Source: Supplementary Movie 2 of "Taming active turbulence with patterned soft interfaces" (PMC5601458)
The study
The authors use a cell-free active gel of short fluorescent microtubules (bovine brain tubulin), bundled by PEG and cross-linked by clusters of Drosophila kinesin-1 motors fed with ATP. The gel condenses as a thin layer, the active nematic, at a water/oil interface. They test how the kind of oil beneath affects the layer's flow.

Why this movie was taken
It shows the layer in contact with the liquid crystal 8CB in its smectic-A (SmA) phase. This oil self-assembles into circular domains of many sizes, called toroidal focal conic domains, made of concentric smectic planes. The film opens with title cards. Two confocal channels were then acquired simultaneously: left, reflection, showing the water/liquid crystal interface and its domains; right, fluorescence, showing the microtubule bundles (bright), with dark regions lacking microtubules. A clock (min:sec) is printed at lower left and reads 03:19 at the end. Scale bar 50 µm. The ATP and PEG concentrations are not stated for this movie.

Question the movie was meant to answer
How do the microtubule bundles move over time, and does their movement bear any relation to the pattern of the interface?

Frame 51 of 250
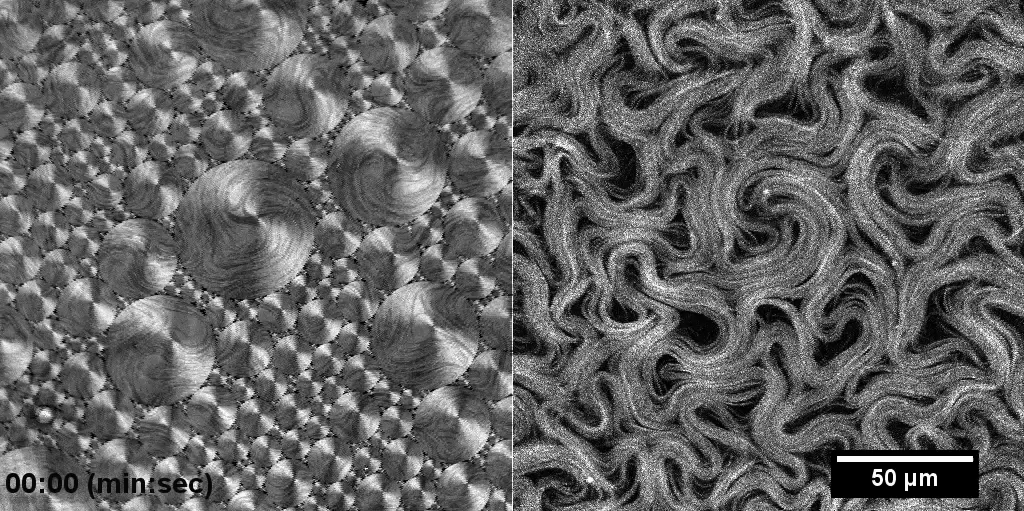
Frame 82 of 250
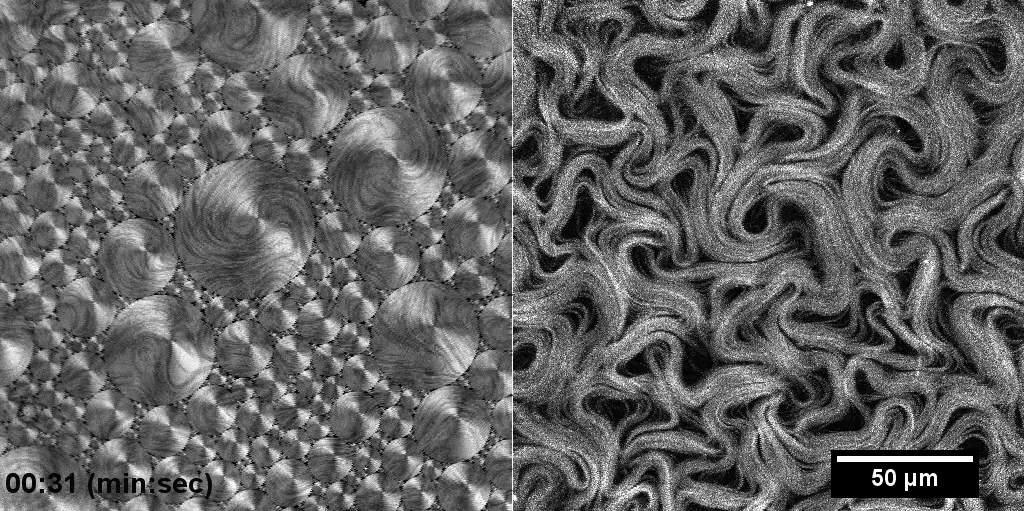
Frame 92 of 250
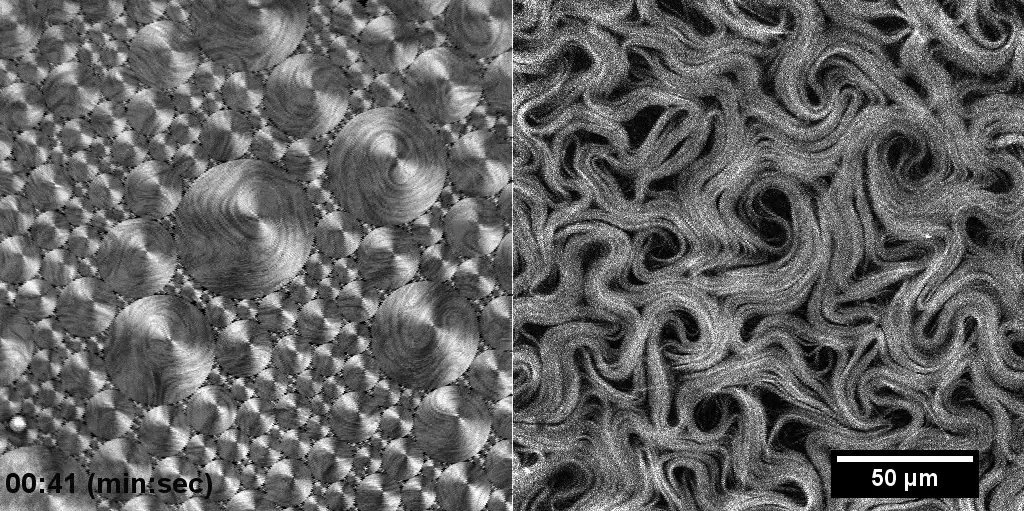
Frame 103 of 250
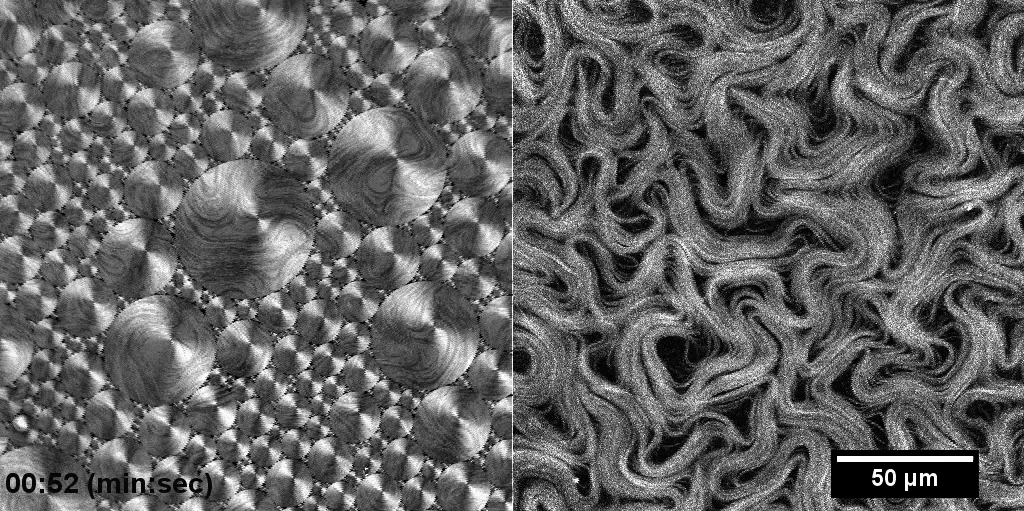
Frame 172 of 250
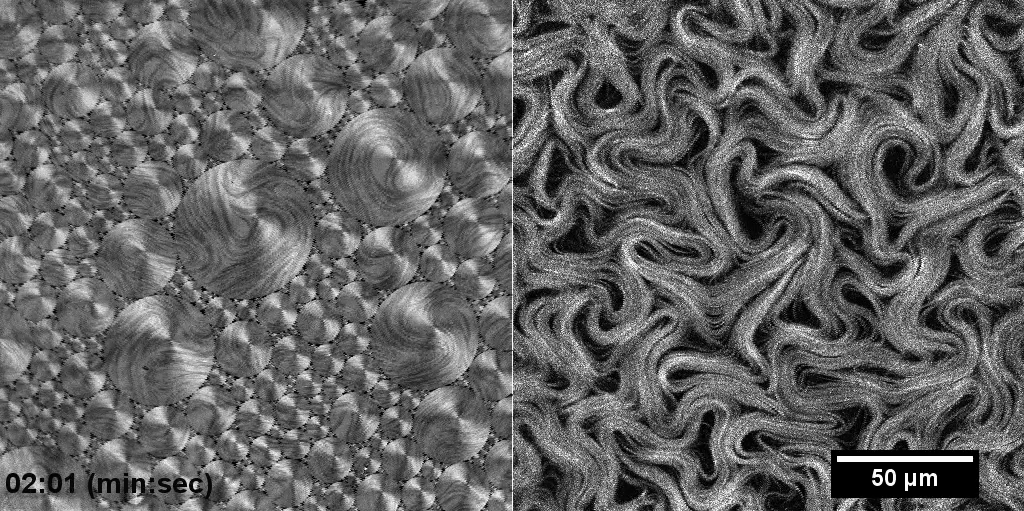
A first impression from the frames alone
The swirl winds and buckles with a near-regular period of about 31 s. Seen: the bundles repeat one sequence of hook, spiral, closed whirl around a filament-poor core, angular core, then inward folds. Best-wound stages come near 00:05, 00:35, 01:06, 01:40, 02:12, 02:43 and 03:13, so intervals are about 30-34 s (frames 57, 86, 114-121, 150, 178-185, 207-214, 242). Known: aligned extensile microtubule bundles are unstable to bending. Inference: kinesin extension lengthens bundles held around the rings until they buckle radially, while circulating flow rewinds the debris, making the disc a relaxation oscillator. The period could also equal the time for a defect pair to orbit the disc, a different mechanism.

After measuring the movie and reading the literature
Microtubule whirl collapses and rewinds every 31 seconds
Over the largest circular patch of the oil, the motor-driven microtubule bundles repeatedly wind into a ring, buckle and rewind about every 31 seconds, a periodic cycle that the source paper itself already describes and explains.

Microtubule bundles over the largest smectic disc do pass repeatedly through the stages the first reader described. Arms hook and wind into a spiral, close into a ring around a filament-poor core, become angular and fold. Azimuthal order, a measure of how closely bundles follow circles about the disc, oscillates with a 31 s period over six intervals, with autocorrelation 0.78 at one period and 0.71 at two. The result holds for shifted centres and separate annuli, and 0 of 193 overlapping windows off the large discs is as regular. The firm claim stops at this one disc. Two neighbours show periods of 27-29 s and a fourth is irregular, but none of these three is more regular than the best off-disc windows. In the isotropic-oil control, Movie 1, mean azimuthal order is absent, and the 26-36 s correlation is weak on average though 0.54 in the best window.

What causes the cycle was not tested, since no ATP series or stress measurement exists for this film. The likely mechanism is the bending instability of extensile bundles: motors stretch bundles along the rings, the aligned band buckles, defect pairs appear, and the swirl winds the material up again. Defect counts are lowest when order is highest, although the +1/2 count is only weakly periodic. In four of four discs the swirl is fastest 8-10 s before best order, slowest 2-6 s after it, and its mean circulation never reverses.

The orbit time of a defect pair is not excluded as the clock. Tracked defects average 31 s per orbit, and three of three discs measured turn about once per cycle at 0.4 of their radius. Against it, rigid rotation cannot change an order measure averaged round a ring (inference), orbit time depends strongly on radius, and Movie 5 turns 1.2-2.0 times per cycle. Hence the interpretation is only partly supported.

The finding is already in the source paper. It says that swirls are 'periodically disrupted and reconstituted' by radial buckling with handedness preserved, and that stress is released in periodic bursts of defect creation. Fig. 5 shows the cycle and Fig. 6 plots a tracer speed period of about 25 s. A reviewer had asked what sets this time. Periodic defect nucleation in hard-walled disks is described in PMC9637202, which cites Opathalage et al.. What I add is only the 31 s value for this disc and the winding comparison. A decisive test would vary ATP and disc diameter and ask whether turns per cycle stay constant.

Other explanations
1. Orbit time of the defect pair as the clock, about 25% as sole cause. For: +1/2 tracks give a time-weighted orbit of 31 s (24 tracks) and pattern rotation at 0.4 radius takes 29 s. Against: S averaged round a ring is unchanged by rigid rotation, so orbiting alone cannot make the dips (inference); orbit time varies from 21 to 73 s with radius; single tracks range from 16 s to over 60 s; in Movie 5 turns per cycle at 0.4 radius are 1.2-2.0. A mixture, with winding timing the refilling stage, remains open.
2. Chance regularity in turbulence, about 5% for the main disc: 0 of 193 overlapping windows match, but the best reach 0.62 against 0.71. For the other 3 discs chance cannot be excluded by this measure.
3. Drift, focus or compression artefact, under 2%: core brightness and order agree, S is local, and the encoding bump is at 24 frames.
4. Coupling to neighbouring discs, about 10% as a contributor: correlation of order with the main disc is 0.60 (upper right, 2 s lag), 0.63 (lower left, 6 s) and 0.29 (right, 8 s), from one short record.

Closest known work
PMC5601458 (opened, the source) is the nearest: same system, same cycle, same mechanism, comparable period; it differs only in measuring the period with a tracer in another domain. PMC9637202 (opened in passages): hard-walled disks; it describes Opathalage et al. 2019, where a central +1/2 pair is periodically disturbed by nucleation of a new defect pair, with stress minima just before nucleation; same kind of cycle, but with solid walls. I did not find or open the Opathalage paper. PMC5121334 (abstract only): periodic defect motion on active nematic shells; there the geometry is a sphere. Left as new: only the 31 s value for this disc and the winding comparison.

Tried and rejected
Synchrony of all discs: not supported, since periods and lags differ and the right-hand disc is irregular. Period rising simply with disc size: not supported, since the small swirls in Movie 5 are also slow, suggesting a difference between samples. First PIV orbit times (48 s and more) were discarded as absolute values because ring-by-ring correlation gives faster rotation; PIV was kept for sign and timing. Net charge inside the disc averaged 0.23 rather than 1, so the defect counts are only relative. Movie 6: only overlay pixels were counted, and no track or period was obtained.

